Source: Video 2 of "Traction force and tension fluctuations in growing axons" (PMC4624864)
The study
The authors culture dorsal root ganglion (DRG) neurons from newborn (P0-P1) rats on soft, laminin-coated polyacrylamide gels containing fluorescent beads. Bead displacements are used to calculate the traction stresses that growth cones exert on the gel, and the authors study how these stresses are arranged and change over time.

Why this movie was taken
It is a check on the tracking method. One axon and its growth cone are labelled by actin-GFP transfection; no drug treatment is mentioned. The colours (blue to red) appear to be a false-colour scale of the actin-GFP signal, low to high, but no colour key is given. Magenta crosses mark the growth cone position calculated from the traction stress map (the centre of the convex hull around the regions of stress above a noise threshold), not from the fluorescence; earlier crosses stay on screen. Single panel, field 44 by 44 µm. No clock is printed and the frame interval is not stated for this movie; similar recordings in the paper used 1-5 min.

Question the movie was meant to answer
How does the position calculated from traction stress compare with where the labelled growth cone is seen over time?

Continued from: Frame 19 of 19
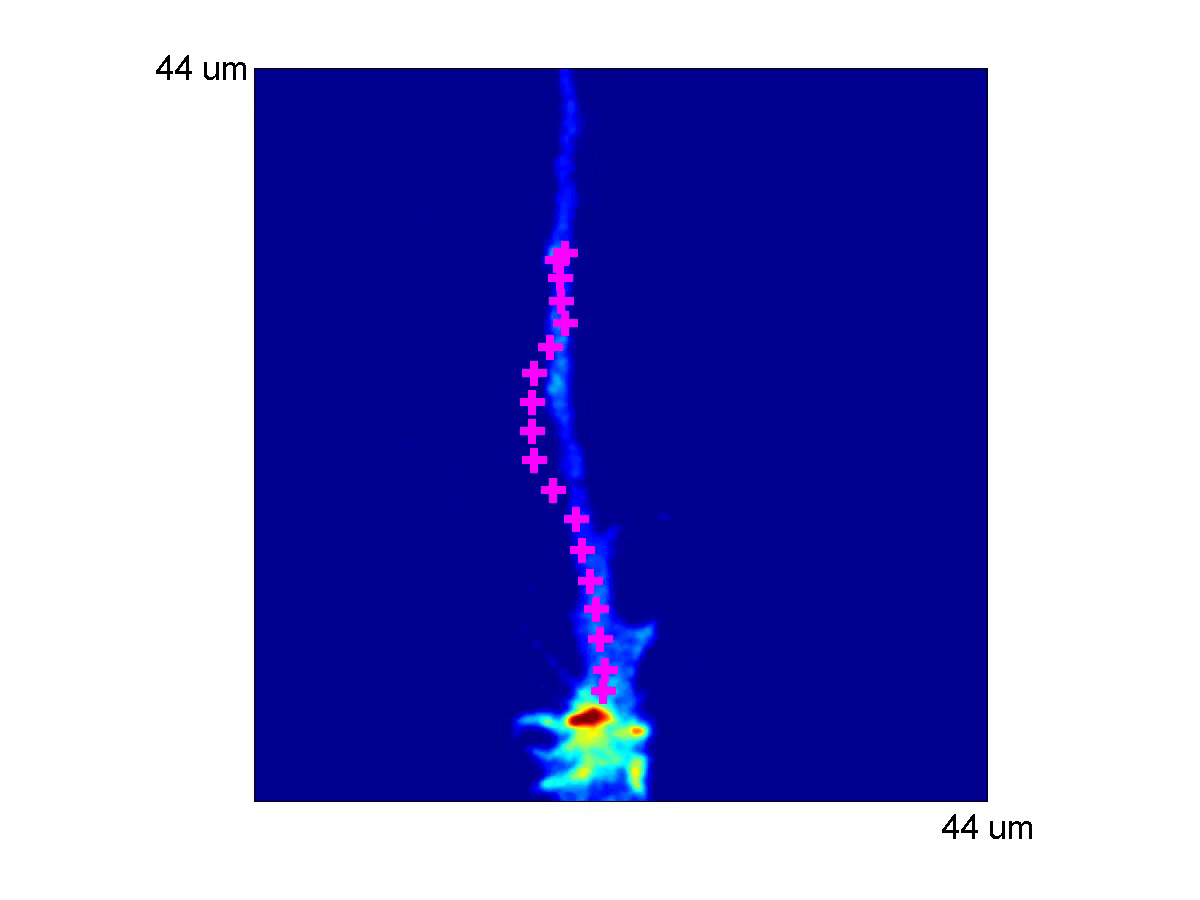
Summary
A DRG growth cone extends its axon by cycles of protrusion, adhesion and contraction. In growth cones generally, actin assembles at the front, myosin II pulls it back, and adhesions pass that pull to the substrate (PMC4584967). Only frame numbers are available, because the interval is not stated. The cone began spread and attached (frame 1), probed sideways and then advanced, its neck narrowing into new shaft (frames 4-7). It built a side lobe (frame 10), then abandoned it and shrank to a nearly stalled tip (frame 12). It recovered by veering to the other side behind a small veil and new filopodia (frame 15), surged forward as a broad cone (frame 17), and ran out of the field (frame 19). Its brightest actin moved nearly 30 µm distally overall, with pauses and jumps. The order of filopodium, veil, then actin-rich body fits protrusion followed by engorgement, although adhesions, myosin and microtubules were not imaged.

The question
The movie answers this partly. The traction-derived position follows the labelled growth cone's overall route well, over about 26 µm, within about 4 µm of its centre. It lies at the core's margin in frame 1, between the distal lobes in frame 7, and mid-cone in frame 17. It also records the slow sideways swings, about 2 µm toward the side lobe (from frame 7) and back (from frame 12), but smaller and sometimes earlier than the labelled cone's. Agreement fails for brief behaviour: it keeps steps of 1.7-1.9 µm through the stall, jump and surge, lies about 1.2 µm outside the cone in frames 13-14, and trails the brightest actin by nearly 2 µm in frame 19, where the cone is cut off. A five-frame average of the labelled cone's centre reproduces its sideways path to about 0.3 µm, so smoothing is a likely cause. Stressed area and actin abundance also need not share a centre, and one unclocked axon without a stress map cannot separate these.

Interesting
The traction-derived position shifted toward the flank before the side lobe filled (frames 7-8), then no farther as the lobe grew and was lost (frames 10-12). Lobes that do not engage the gel may be the ones lost. Confidence is low, because smoothing would shift the timing and flatten the response. Unsmoothed stress maps with labelled paxillin, over many lobes, would test whether early traction predicts survival.

The shaft left its earlier track, lying up to about 2.5 µm aside by frame 15. Near where it enters the field it thinned from about 2.5 µm to 1.3 µm by frame 8 and 0.9 µm by frame 19. It is probably loosely attached and under tension, but consolidation alone could narrow it. Widths at half of the local maximum make dimming an unlikely explanation, though actin may not fill the shaft. Severing it by laser and measuring recoil, with a membrane marker for width, would test this.

Two actin structures stayed put as the cone left: a compact spot it surged past (frames 15-18, dimmed by 19), and a faint strand where the side arm had been, seen on and off from frame 12 to 18. They may be anchored adhesive sites. Confidence is moderate that they stayed put, low on their identity. Imaging vinculin and myosin II with bead displacements there would help.

